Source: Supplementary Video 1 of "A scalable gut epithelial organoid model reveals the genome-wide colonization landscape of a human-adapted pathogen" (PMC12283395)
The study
The authors grow enteroids (three-dimensional gut epithelial assemblies derived from human jejunal stem cells) in suspension, infect them with the bacterium Shigella flexneri, and test which bacterial genes matter for infection.

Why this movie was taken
It is part of the basic description of the infection model. One live enteroid is shown in a single panel. It is basal-out: the basal side of the epithelium faces the medium and the lumen is inside. It was infected with wild-type Shigella M90T at a multiplicity of infection of 40. Grey is transmitted light (differential interference contrast). Green is GFP from the bacterial reporter puhpT-GFP, used to report Shigella in the host cell cytosol; host cells carry no fluorescent label. In the protocol, gentamicin is added after the first hour against bacteria outside cells. Frames are 5 min apart; the printed clock (apparently hours:minutes after infection) runs from 03:00 to 09:00. Scale bar 40 µm.

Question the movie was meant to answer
Where in the enteroid is the bacterial reporter signal seen, and does it change over the hours filmed?

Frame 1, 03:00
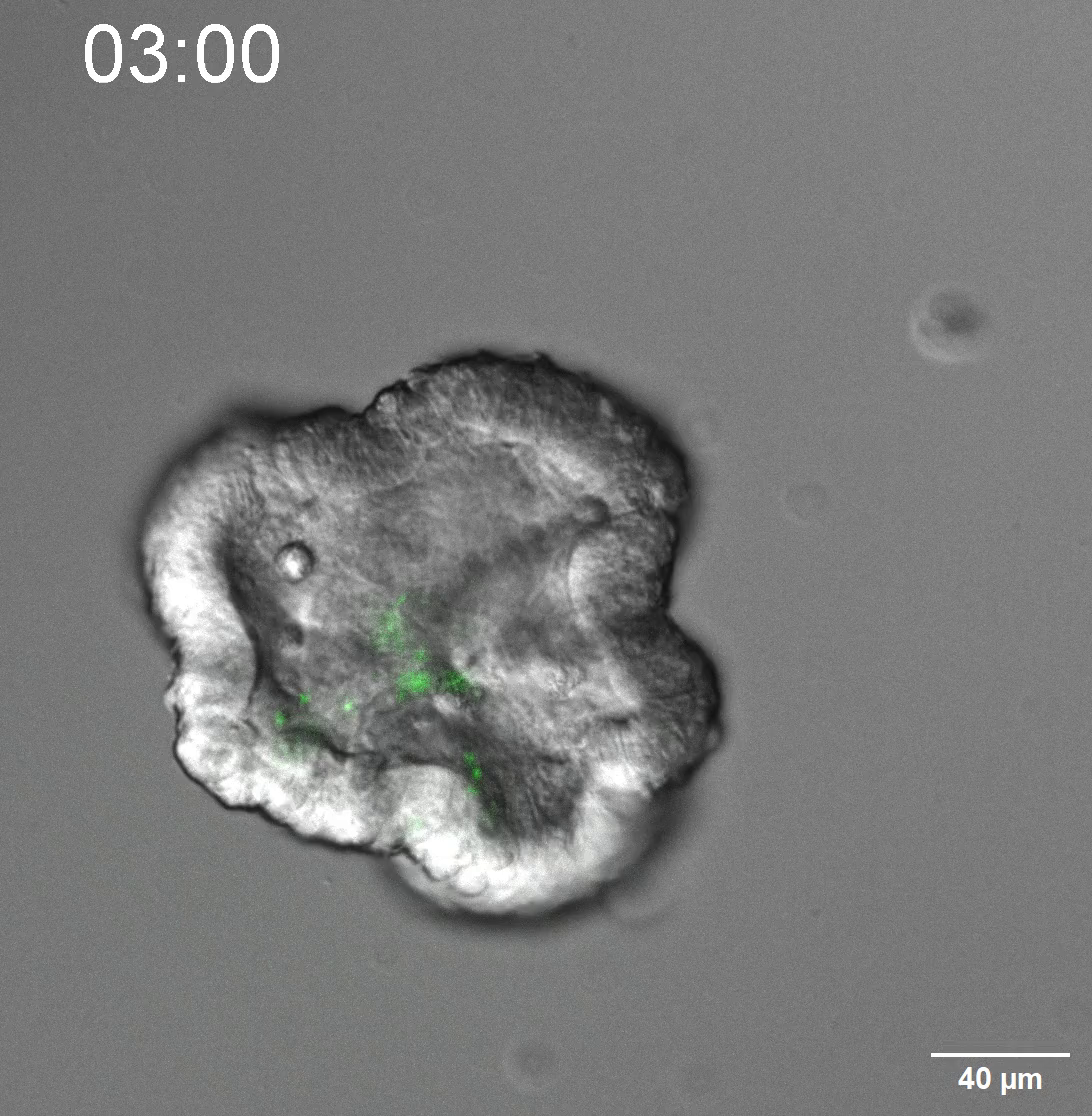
This enteroid is a folded epithelium around an enclosed lumen, about 160 µm across. Its wall resembles a columnar layer, roughly 20-25 µm thick, and its basal surface faces the medium. In other polarized epithelia, Shigella enters poorly through the apical brush border and much better basolaterally, so this orientation exposes the favourable side. Known steps follow: type III secretion effectors drive uptake, the bacteria break their vacuole, replicate in the cytosol and use IcsA to polymerize host actin, pushing into neighbouring cells. The uhpT promoter responds to glucose-6-phosphate, abundant in host cytosol, so GFP reports bacteria that have reached that compartment; those still in vacuoles should stay dark. Because GFP is stable, it can outlast that exposure.

At 3 h, infection is established but patchy. Reporter-positive bacteria form a few small spots and hazier clusters up to about 10 µm wide, large enough to hold several bacteria, in one half of the enteroid, while most of the epithelium and the medium lack signal. Some lie along the inner, apical border of the wall; others overlie the centre, where they could occupy epithelium above or below the focal plane, or shed cells in the lumen. The wall remains continuous, without obvious collapse. The film can now test whether these foci grow, spread or disappear.

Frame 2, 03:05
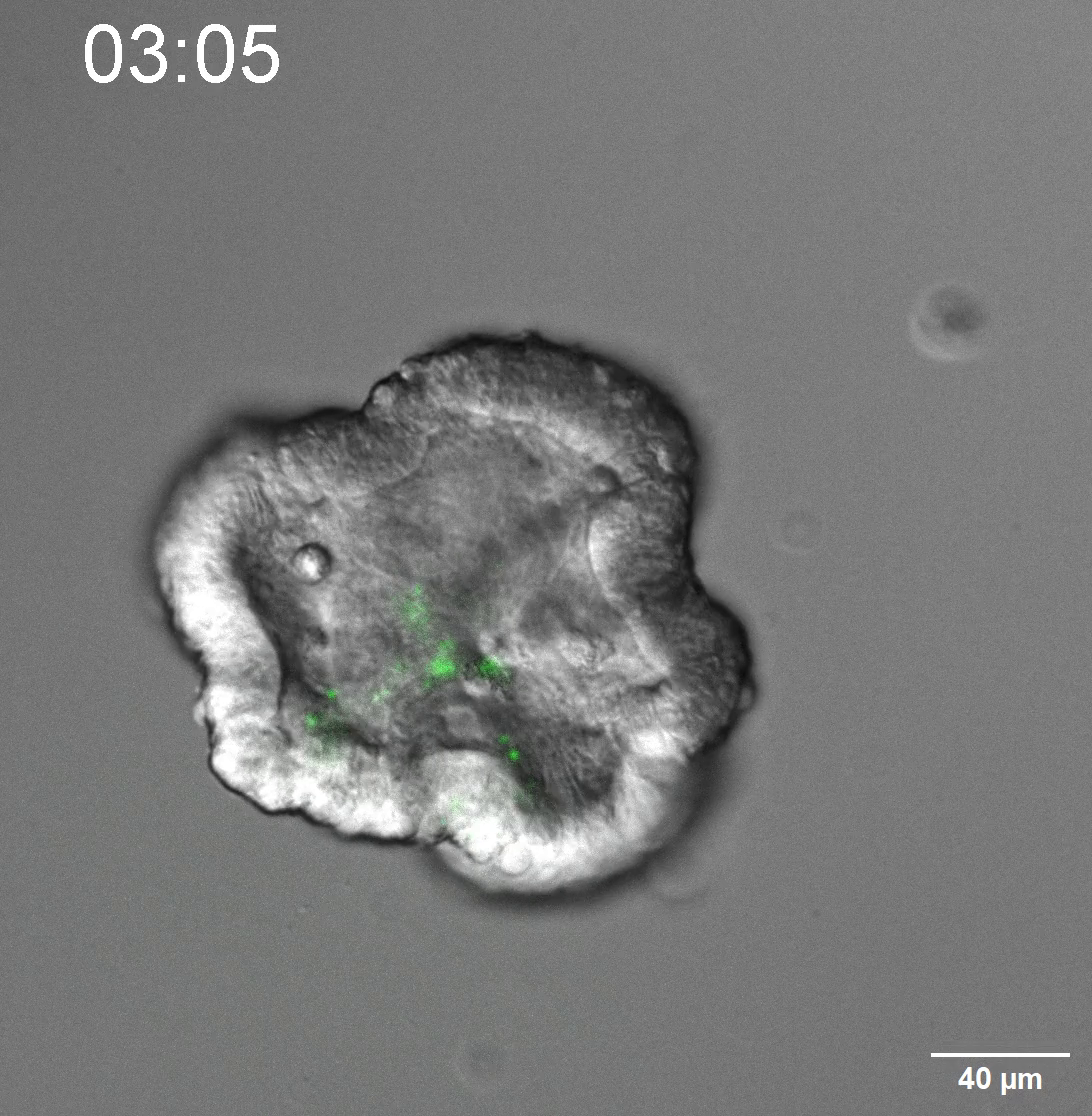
The infected foci hold their places in the epithelium over these five minutes, with no clear spread or growth. The whole enteroid has turned and shifted slightly in suspension, carrying wall folds, the round body inside and the reporter-positive clusters together. That shared motion suggests most of these bacteria are held within the tissue or in material moving with it, rather than swimming free.

Only small details differ. The compact spot between the wall-side and central foci now looks like a fainter, broken streak, and the row of spots beside the lower fold shows two distinct points instead of three. Actin-propelled Shigella in other cells can travel several micrometres per minute, so local movement is possible, but a slight tilt out of focus would look the same. Little growth is expected anyway: Shigella typically needs roughly 30-40 minutes to double in cytosol. The wall remains continuous.

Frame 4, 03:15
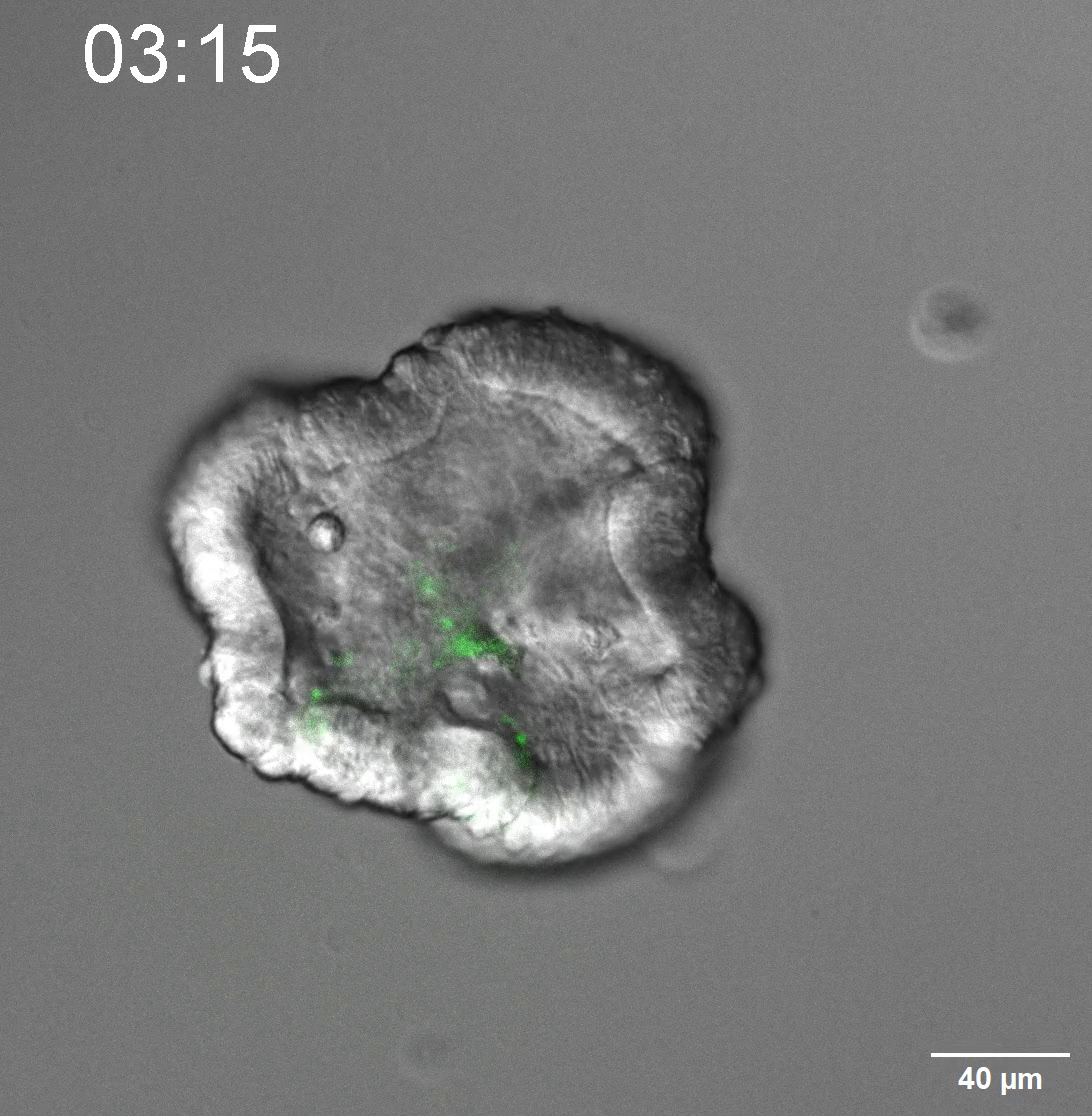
The central bacteria now form one connected patch. Two reporter-positive clusters that were a few micrometres apart at 03:05 are joined by a band of signal, and the hazy group next to them has resolved partly into separate points. Ten minutes is less than one typical Shigella doubling, so growth alone probably does not explain this. Bacteria moving by actin-based motility within or between adjacent cells could close such a gap, as could reporter switching on in bacteria that were dark.

Tilt remains a strong alternative: the enteroid is still drifting, internal structures are changing focus, and the streak between the wall and the centre has faded to haze. The infected sites beside the lower fold and at the inner border of the wall persist, so these bacteria are staying with the tissue. Part of the wall-side signal overlies the epithelium itself, consistent with bacteria inside its cells, though depth is uncertain. The wall stays continuous.

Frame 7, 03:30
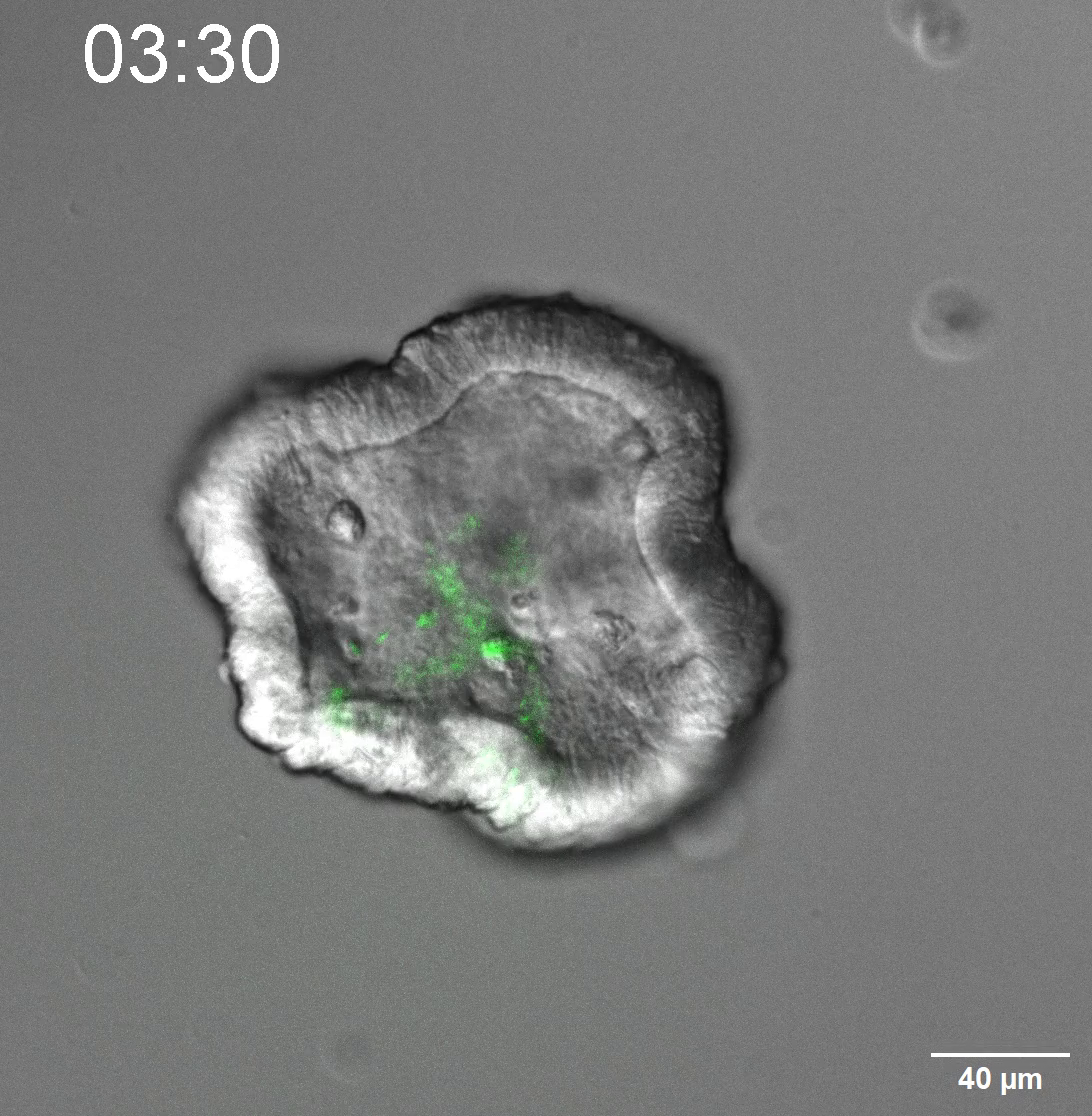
The infection now occupies more of the epithelium's central region, and the change builds over 15 minutes rather than flickering. Reporter-positive bacteria extend from the central focus in uneven arms, one away from the lower fold, one toward the left wall and, more patchily, one toward the lower fold, whose separate spots have become a broader cluster. Growth alone should add less than half a doubling, so the wider pattern probably also reflects actin-driven spread into neighbouring cells and dark bacteria switching on uhpT. Without host cell borders, cell-to-cell passage cannot be confirmed, and focus is still shifting, which could reveal bacteria at other depths.

Within the centre, signal has condensed into one bright focus beside rounded, refractile material. This could be a heavily infected cell or bacteria associated with a shed one. Discrete spots persist between centre and left wall, so the earlier fading there did not mean bacterial loss. The wall remains continuous, without visible collapse.

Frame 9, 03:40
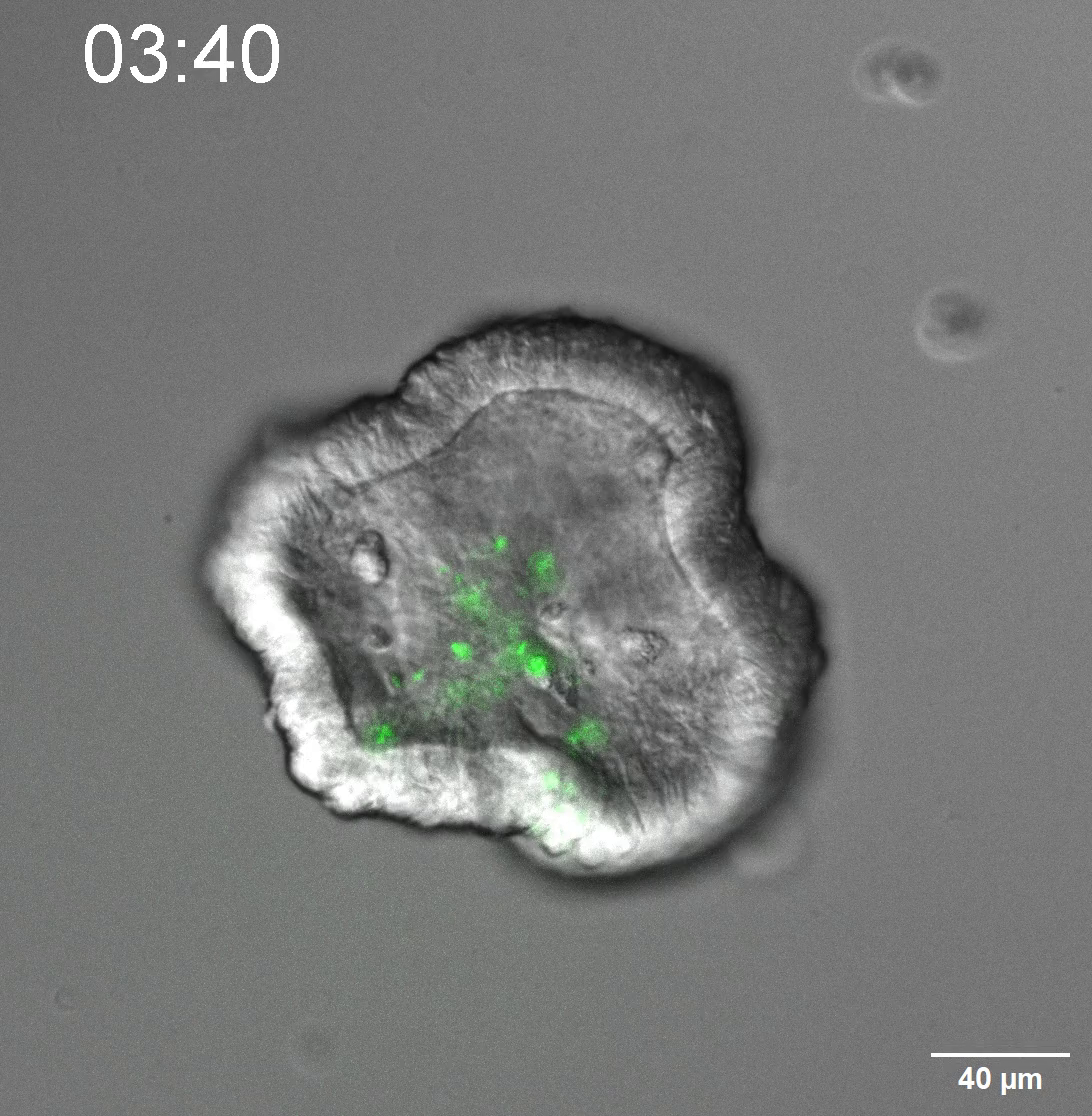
The infection is now resolving into separate, rounder foci rather than advancing outward. Bacteria in the arm toward the lower fold have gathered into a cluster about 10 µm across, with a gap separating it from the centre, so that arm was probably not a lasting front of spread. The hazy cluster on the opposite side of the centre and a spot between centre and left wall have brightened stepwise through these ten minutes.

Several clusters are about as wide as one enterocyte viewed end-on. Bacteria multiplying and accumulating GFP inside individual cells would produce this pattern, although the short interval allows only a fraction of a doubling and refocusing could sharpen the clusters too. Without labelled borders, one cluster per cell is a guess.

The brightest focus still adjoins the refractile material, which now looks more elongated, perhaps a cell being deformed or shed, or simply tilted. Both wall-associated sites persist, and the epithelial wall remains continuous.

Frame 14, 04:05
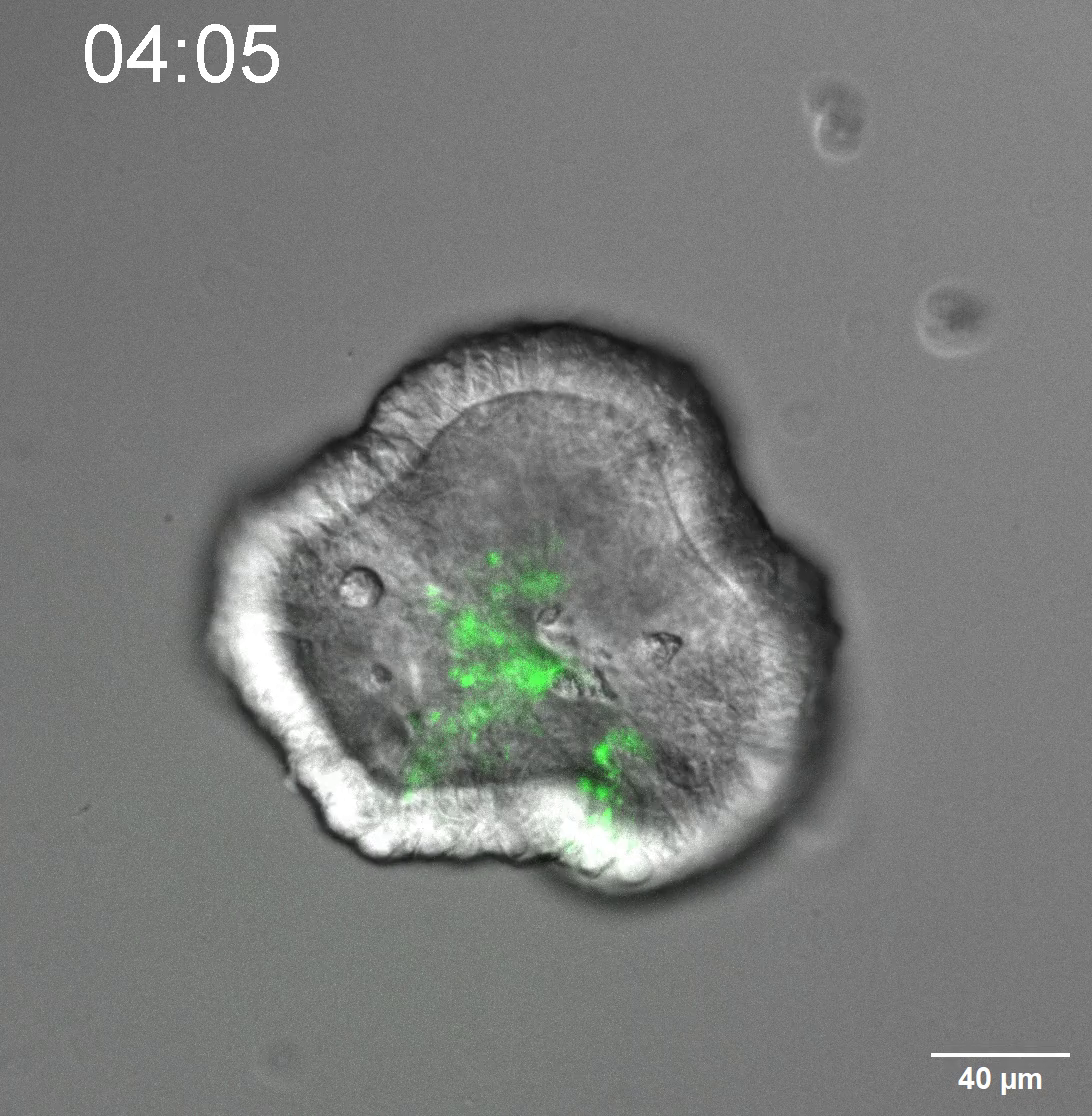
The infection is filling in between its foci while staying in the same half of the enteroid. The brightest focus, beside the refractile material, widens by 03:55, and by 04:05 reporter-positive bacteria form a nearly continuous central patch. At the lower fold, bacteria brighten into a chain linking the former round cluster to the wall, still separated from the centre. The separate foci at 03:40 were therefore a passing arrangement.

The reporter-positive area more than doubles in these 25 minutes, somewhat more than most of one doubling would give, so growth plus GFP accumulation probably explain much of the brightening. Short-range spread through neighbouring enterocytes would help explain the filled gaps, although overlap in depth could also join them. The compact cluster at the left end of the lower wall loosens after 03:50 into a dimmer streak toward the centre, by bacterial dispersal or defocus.

The enteroid itself is unfolding. The wall folds opposite the infected half, deep at 03:00, have smoothed out, and the projected area is about 8% larger than at 03:00, most simply by the lumen filling with fluid. The refractile material now looks granular and clumped, perhaps a dying or shed cell. The wall stays continuous, and the opposite half remains without visible signal.

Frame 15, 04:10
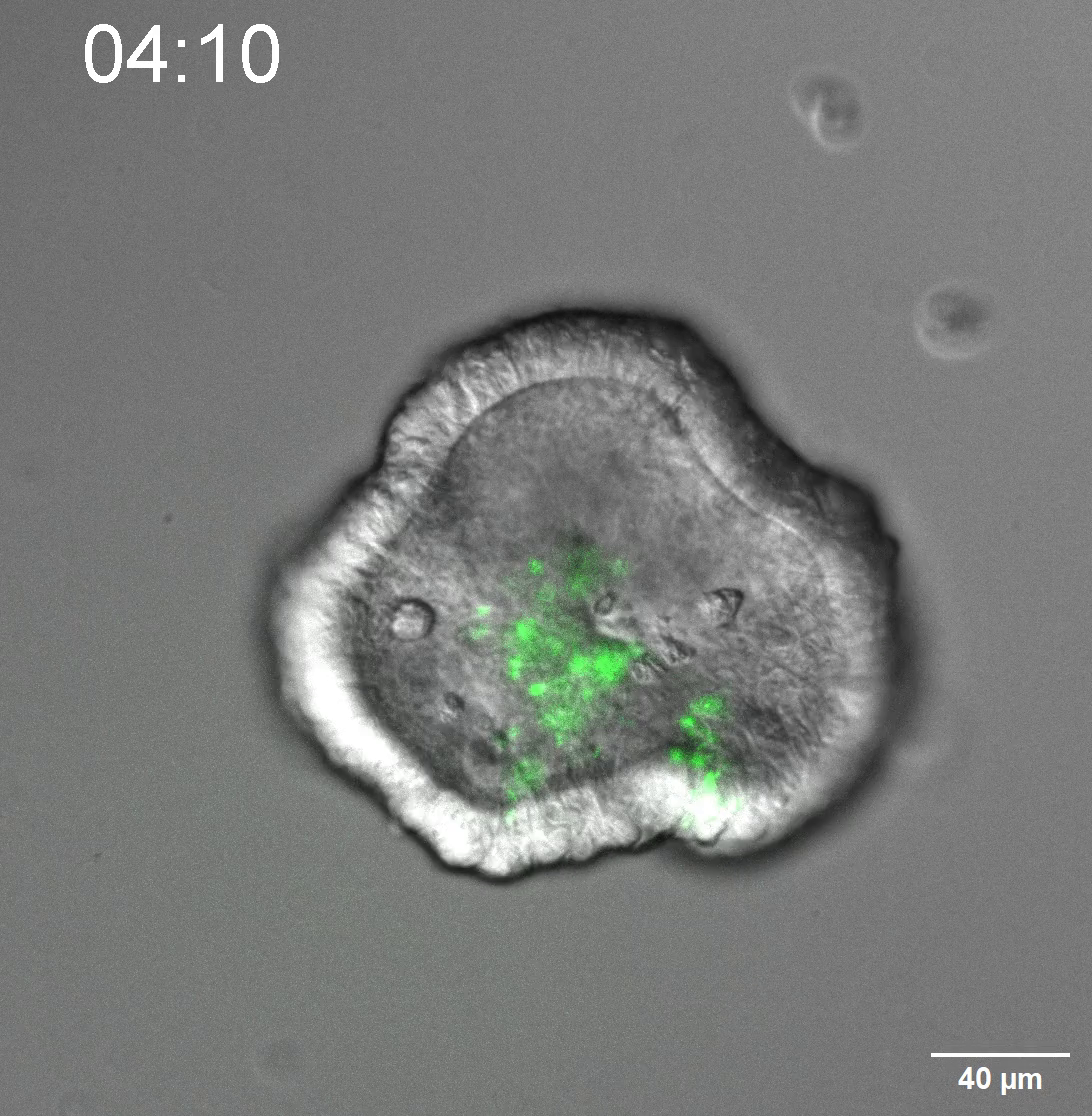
The infection keeps its layout over these five minutes. The enteroid drifts about 20 µm and turns by roughly 10-15 degrees, and the central bacteria, the chain at the lower fold and the streak at the left end of the lower wall turn with it. Keeping their places relative to the round body and the refractile material through this turn strengthens the case that most bacteria are held in the tissue or in attached cells, not floating loose in luminal fluid.

Within that layout, the central patch and the fold chain look more punctate, while the cluster farthest from the fold becomes dimmer and more diffuse. Local bacterial movement could contribute, but a change in tilt would explain sharpening at one site and blurring at another, and too little time has passed for much growth. The brightest focus still adjoins the granular material, and the wall remains continuous.

